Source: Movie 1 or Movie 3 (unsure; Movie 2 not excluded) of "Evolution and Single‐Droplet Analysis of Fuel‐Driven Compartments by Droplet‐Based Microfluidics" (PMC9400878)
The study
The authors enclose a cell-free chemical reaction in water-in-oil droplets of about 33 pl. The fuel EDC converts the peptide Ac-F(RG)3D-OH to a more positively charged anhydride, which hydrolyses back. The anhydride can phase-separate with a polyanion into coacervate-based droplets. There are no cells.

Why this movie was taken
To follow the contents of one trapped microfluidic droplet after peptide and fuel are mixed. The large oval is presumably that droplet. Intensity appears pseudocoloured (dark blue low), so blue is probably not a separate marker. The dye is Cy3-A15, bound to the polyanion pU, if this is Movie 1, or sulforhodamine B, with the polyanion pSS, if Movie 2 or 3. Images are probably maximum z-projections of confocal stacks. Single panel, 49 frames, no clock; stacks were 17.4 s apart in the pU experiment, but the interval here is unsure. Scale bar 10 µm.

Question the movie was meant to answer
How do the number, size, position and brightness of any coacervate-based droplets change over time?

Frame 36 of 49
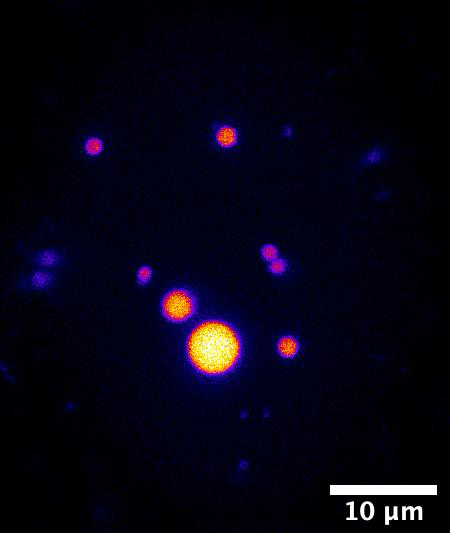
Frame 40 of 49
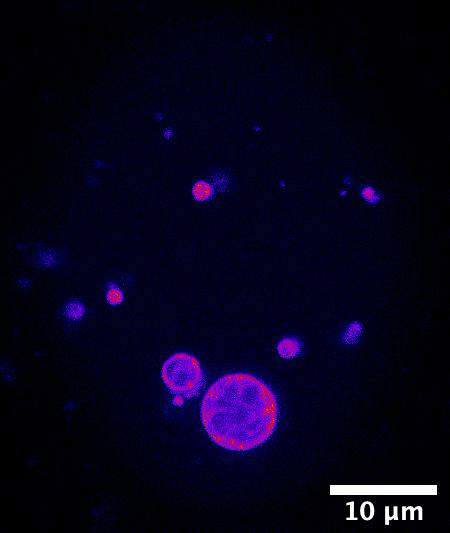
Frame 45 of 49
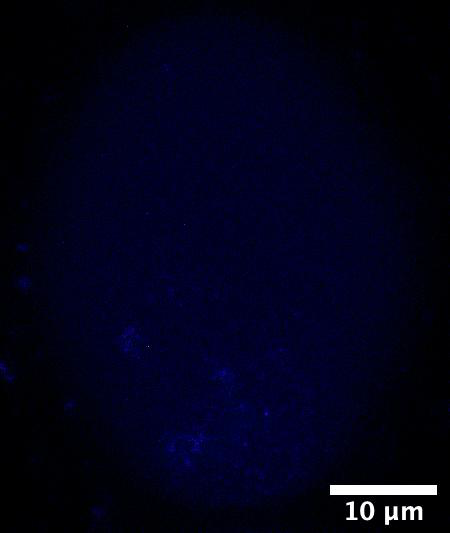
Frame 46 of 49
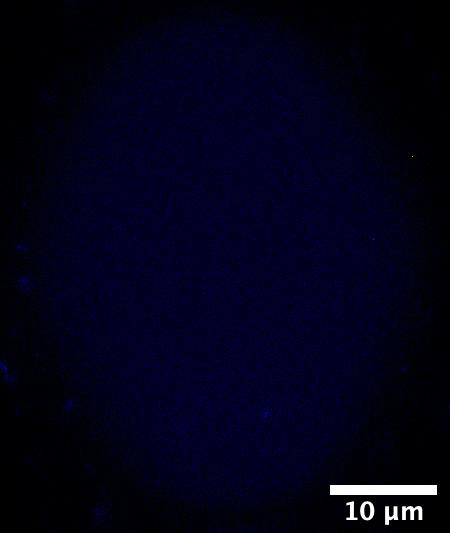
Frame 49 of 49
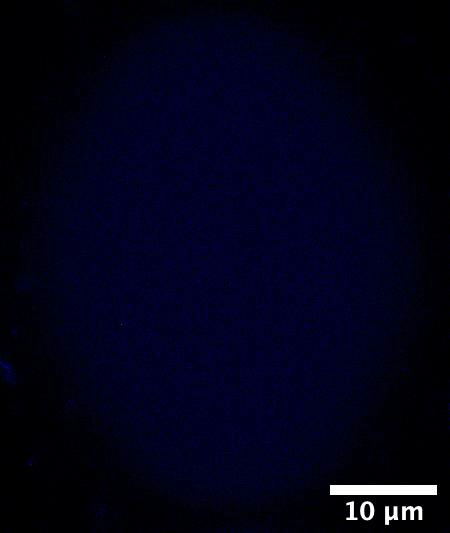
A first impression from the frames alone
Coacervates migrate collectively toward one end of the vessel as they begin to dissolve. Seen: until about frame 35 several coacervates sit fixed in the upper half. From frames 36-40 they come loose, and the population then shifts downward. The dominant body moves roughly 10 µm by frame 44, the former upper fixed body also ends in the lower half, and bodies near the right edge descend. By frames 43-44 the upper half is almost empty. Many bodies have dim twins in frames 36-40, as expected if they moved quickly during a stack. The vessel outline and outside marks do not show a comparable shift. The notes treat this as pair drift plus separate unpinning, but the common onset with vacuolation and dye release suggests one cause. Inference: dissolution may set up a density-driven or Marangoni flow, or lower adhesion so that a pre-existing flow or tilt carries everything. Swelling should make the bodies less dense, so simple sinking explains it poorly unless the image plane is tilted.

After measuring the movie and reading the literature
Dissolving droplets come loose and drift one way
In one trapped water droplet, nine of nine followed peptide–RNA bodies, most of which had sat still for minutes, came loose at different times around the start of dissolution and ended up lower in the image; the cause was not tested.

What cannot be decided comes first. This is one vessel, without tracers, depth or chip rotation, and the only other movie that shows dissolution does not repeat the effect: its last three pSS bodies move two down, one up.

In this pU vessel, several bodies sit almost still for minutes. The largest stays within about 8 px from frame 25 to 37, too little for a free sphere of that size in water, so it was probably held at a wall (inference; a related pSS system sinks and slightly wets the floor). Dye starts leaking into the surroundings from about frame 31, and the still sites are vacated between frames 34 and 43, one after another. The reader's common onset is therefore not right. Nor is release strictly tied to dissolution: one small body left its place at frames 28-29, and another shifted at 27-28, before the background rose.

The shared direction holds. Nine of nine followed bodies end lower by frame 43, by 1.4 to 19.4 µm, although 8 of 53 steps are upward, two bodies hardly move, and three links are ambiguous. A direction-neutral linker gives 1.41 µm per frame downward in frames 36-43, with 8 of 8 intervals down; four earlier windows show no significant mean, but their intervals overlap in part with the late one (permutation p=0.005, post hoc). Stage drift is excluded. Brownian motion is unlikely for the group, though only 4 of 9 bodies exceed z=2 alone.

The cause is untested. Small bodies moved at least as far as the largest, which favours being carried by fluid over settling. Bodies still fixed while neighbours moved argue against the vessel rotating. Yet no return stream is seen, and the mean position of all bodies does not shift clearly until frame 41. Before dissolution, hand tracks already include long one-way runs, two down and one up, and the largest body itself rose about 4 µm in frames 19-25. A pre-existing circulation is thus at least as likely as a flow made by dissolution.

The paper shows this experiment in Fig 2 and Fig S3 and does not report the drift. Its statement of no convection and purely Brownian motion concerns pSS. The nearest outside result, condensates swimming toward dissolving conditions, needs a gradient not shown here. What is left as new is small: staggered release and shared drift during dissolution in one vessel.

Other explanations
1. Dissolution-made flow (solutal buoyancy or Marangoni), 0.15. For: significant net drift only late. Against: one vessel, not repeated in pSS, long one-way runs and some releases occur earlier.
2. Pre-existing circulation catching released bodies, 0.3. For: early runs up and down. Against: no significant early net mean (circulation can average to zero).
3. Settling or rolling on a tilted or curved wall, 0.25. For: late convergence (M2 dx +10.8, RM +6.1 µm); pSS bodies lie at the bottom, pU less so. Against: no size scaling.
4. Brownian motion plus chance, 0.1. For: sigma 3-8 µm per body, 5 of 9 bodies below z=2. Against: 9 of 9 positive, combined z about 5 if independent; 8 of 8 intervals.
5. Whole-vessel rotation, 0.05. Against: R1, ER and EL stay fixed while others move.
6. Vacuole-popping jets, 0.03: no reason for one shared direction.
7. Stage drift: excluded.
Remainder: other or mixed.

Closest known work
Nearest opened: PMC11082165 (passages): BSA condensates swim along solute gradients toward dissolution. Same: motion tied to dissolving conditions. Differs: gradients are imposed or enzyme-made; no release from a wall, and no gradient is shown here.
PMC10275875 (opened, passages): DNA droplets move when vacuoles pop, 29-176 nm/s. Differs: individual motion away from each vacuole.
PMC7560875 (opened, passages): same peptide/poly-U chemistry in bulk; vacuoles, swelling, fragments drifting by Brownian motion; no collective drift in passages read.
PMC10582082 (opened, passages): same peptide with pSS in microreactors; bodies sink and slightly wet the floor. Supports wall contact; no release or drift in passages read.
PMC13031873 (opened, passages): vacuoles on fuel starvation; no motion in passages read.
PMC9400878 (source, opened): no drift reported.
Left as new: staggered loss of fixed position and a shared net drift during dissolution, in one vessel.

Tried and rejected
Pair-displacement histograms: dropped, because late frames are dominated by texture inside the large body and early frames are too dense to be sensitive; they showed late down 948 v up 610 and no early bias. Automatic large-body tracking locked onto the scale bar after frame 38, so hand positions were used. Single common onset: rejected. Stage drift: rejected. Whole-vessel rotation: disfavoured. Mean y of all bodies: no clean shift before frame 41 (22.7-26.2 µm in frames 35-40), a result that does not support an early collective displacement by itself. Eight literature searches gave no matching report.

